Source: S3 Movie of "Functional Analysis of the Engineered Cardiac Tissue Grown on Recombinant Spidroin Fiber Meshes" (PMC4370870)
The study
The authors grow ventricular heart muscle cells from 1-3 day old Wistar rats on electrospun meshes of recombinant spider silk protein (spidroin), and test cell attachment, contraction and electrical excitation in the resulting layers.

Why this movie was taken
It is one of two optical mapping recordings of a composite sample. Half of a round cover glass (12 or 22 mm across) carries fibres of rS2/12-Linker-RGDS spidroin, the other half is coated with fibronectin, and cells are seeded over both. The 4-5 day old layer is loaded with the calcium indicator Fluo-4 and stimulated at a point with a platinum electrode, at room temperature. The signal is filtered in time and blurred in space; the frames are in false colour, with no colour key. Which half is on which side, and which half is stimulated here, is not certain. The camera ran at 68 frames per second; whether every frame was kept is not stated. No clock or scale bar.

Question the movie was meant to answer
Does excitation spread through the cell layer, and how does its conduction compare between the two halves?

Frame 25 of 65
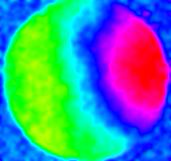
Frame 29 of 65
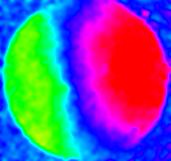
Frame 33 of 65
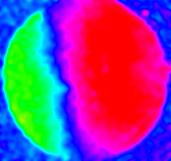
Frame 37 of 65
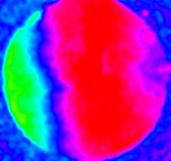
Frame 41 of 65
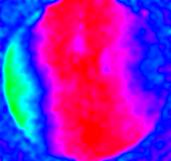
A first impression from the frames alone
Conduction speed halves at one line, where recovery also pauses and peak signal drops. Seen in frames: the half-risen front covers about 4% of the disc's width per frame before mid-disc and about 2% after it. It straightens as it slows. The zone of strongest Fluo-4 signal later stops near the same line, and the recovering edge stands there around frames 46-48. Inference: this is the spidroin/fibronectin border, with weaker coupling, more non-conducting cells or different alignment beyond it. According to the earlier notes, the companion recording shows the speeds swapped with travel direction, which argues against slowing with distance. This answers the question of the movie, but which half carries fibres stays unknown.

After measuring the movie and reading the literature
Heart wave slows crossing onto spider-silk fibres
In one sheet of rat heart cells, filmed twice, a wave of excitation runs at about half speed or less on the half grown on spider-silk fibres, which the paper already reports.

Three things cannot be tested here: where the mesh edge lies in transmitted light, what the unfiltered traces look like, and what differs in the cells. All numbers come from one sample, two movies and one full beat in each.

A wave paced at the right rim crosses the whole sheet and drops to about half speed near a roughly vertical line just left of mid-disc. The half-risen front takes about 13 frames per disc radius on the right and 28 on the left. The left half is slower in 13 of 13 horizontal bands and at 5 of 5 rise thresholds. The change is a break: a broken line beats a straight line and a quadratic in 9 of 9 bands, though a cubic does better in one. The break lies at -0.19 radius, SD 0.09, over 29 rows.

The companion movie S4, paced from the left, is the key test. The left half, now nearest the electrode, is again slower in 13 of 13 bands, so slowing with distance is excluded. S4 has a weakness: its timing is banded every eight frames, with local slowness varying four- to sixfold, against 1.3- to 1.4-fold in S3. Its break falls near the S3 line in 7 of 10 rows but clearly to the right in 3. The step's existence is firm; its exact position is not.

The first reader's other claims hold less well. Recovery does not pause. Across the border strip it is delayed by at most 2.3 frames, while excitation is delayed by 2.9-4.6. The transient is shorter left of the line than just right of it in 13 of 13 S3 bands, also after equal clipping. Far to the right, however, only 6 of 13 bands still show a longer transient after clipping, so a difference between whole halves is not established in S3. S4 agrees with a shorter left transient, subject to its banding. The lower peak on the left is real in sign, but clipping on the right hides its size.

The source paper settles the main point. Fig 7 labels left as spidroin fibres and right as fibronectin and draws two slopes for each direction. The text states a roughly twofold lower speed; Table 1 gives 0.44 +/- 0.05. The border interpretation is supported and the reader's open question, which half carries fibres, is answered. Weaker coupling, more non-conducting cells and alignment remain untested; Fig 5 stains only the mesh.

What is left is the shorter transient beside the border, plotted in Fig 7F but not mentioned in the text. Faster calcium decay on nanofibres is known in human heart cells (PMC4437999), while PMC7917244 found no calcium difference.

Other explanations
1. Slowing with distance from the pacing site (restitution, curvature): about 1%. For: in S3 alone, slow equals far. Against: in S4 the near half is slow in 13 of 13 bands; S3 slowness is flat on each side.
2. Temporal filter or frame timing: about 2% for the speed step. For: S4 is strongly banded, slowness varying 4.2-fold (left) and 6.1-fold (right) with frame number modulo 8, as a 3-level wavelet would give (inference). Its half averages and break positions are therefore rough. Against: in S3 the same measure varies only 1.3-1.4-fold, far less than the step, there are no duplicated frames, and at equal times the two sides differ (frames 26-28: 9.9 right, 17.5 left).
3. Clipping and false colour: negligible for speed (ratio stable from 20% to 80% rise), serious for peak, partial for duration: it removes the far-right gap in S3 (6 of 13 bands left) but not the near-line gap (13 of 13).
4. Sheet motion or uneven cover shaping recovery: about 25%, recovery only. No contraction blocker is found in the text. It cannot explain a step in arrival time.

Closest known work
PMC4370870 (source, opened): same sample, movies, twofold ratio and border. What is left: recovery and signal height, plotted but not discussed. 
PMC4437999 (opened passages): human stem-cell-derived heart cells on aligned PLGA nanofibres show faster Fluo-4 decay and slightly smaller transients than on flat plates. Nearest for the recovery detail, same direction; different cells, polymer and alignment, separate dishes. 
PMC7917244 (opened passages): action potentials shorter on random and aligned fibres, calcium transients not different; speaks against a general calcium effect. 
PMC9377449 (opened passages): larger calcium transients on PCL scaffolds, opposite for amplitude. 
PMC6438583, PMC12787915 (abstracts only): background on conduction with non-conducting cells and on coupling over PCL nanofibres.

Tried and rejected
A first S4 map without unwrapping hue gave false early times, since red is also the bottom of the scale; redone in a check. Local S4 slowness rejected because of 8-frame banding. 'Recovery pauses' rejected. Peak-drop size not estimated because of clipping. My earlier reading that the whole fibronectin half has longer transients was narrowed to the strip near the line, because the far-right gap in S3 did not survive equal clipping. Duration at 50% in S4 is incomplete at u>0.4 (47% of pixels), so 75% was used. Duration maps of the two movies correlate (0.48 at 70%, 0.71 at 50%), local residuals best at or within 6 pixels of zero shift, which supports registration; fixed spots contribute to it.

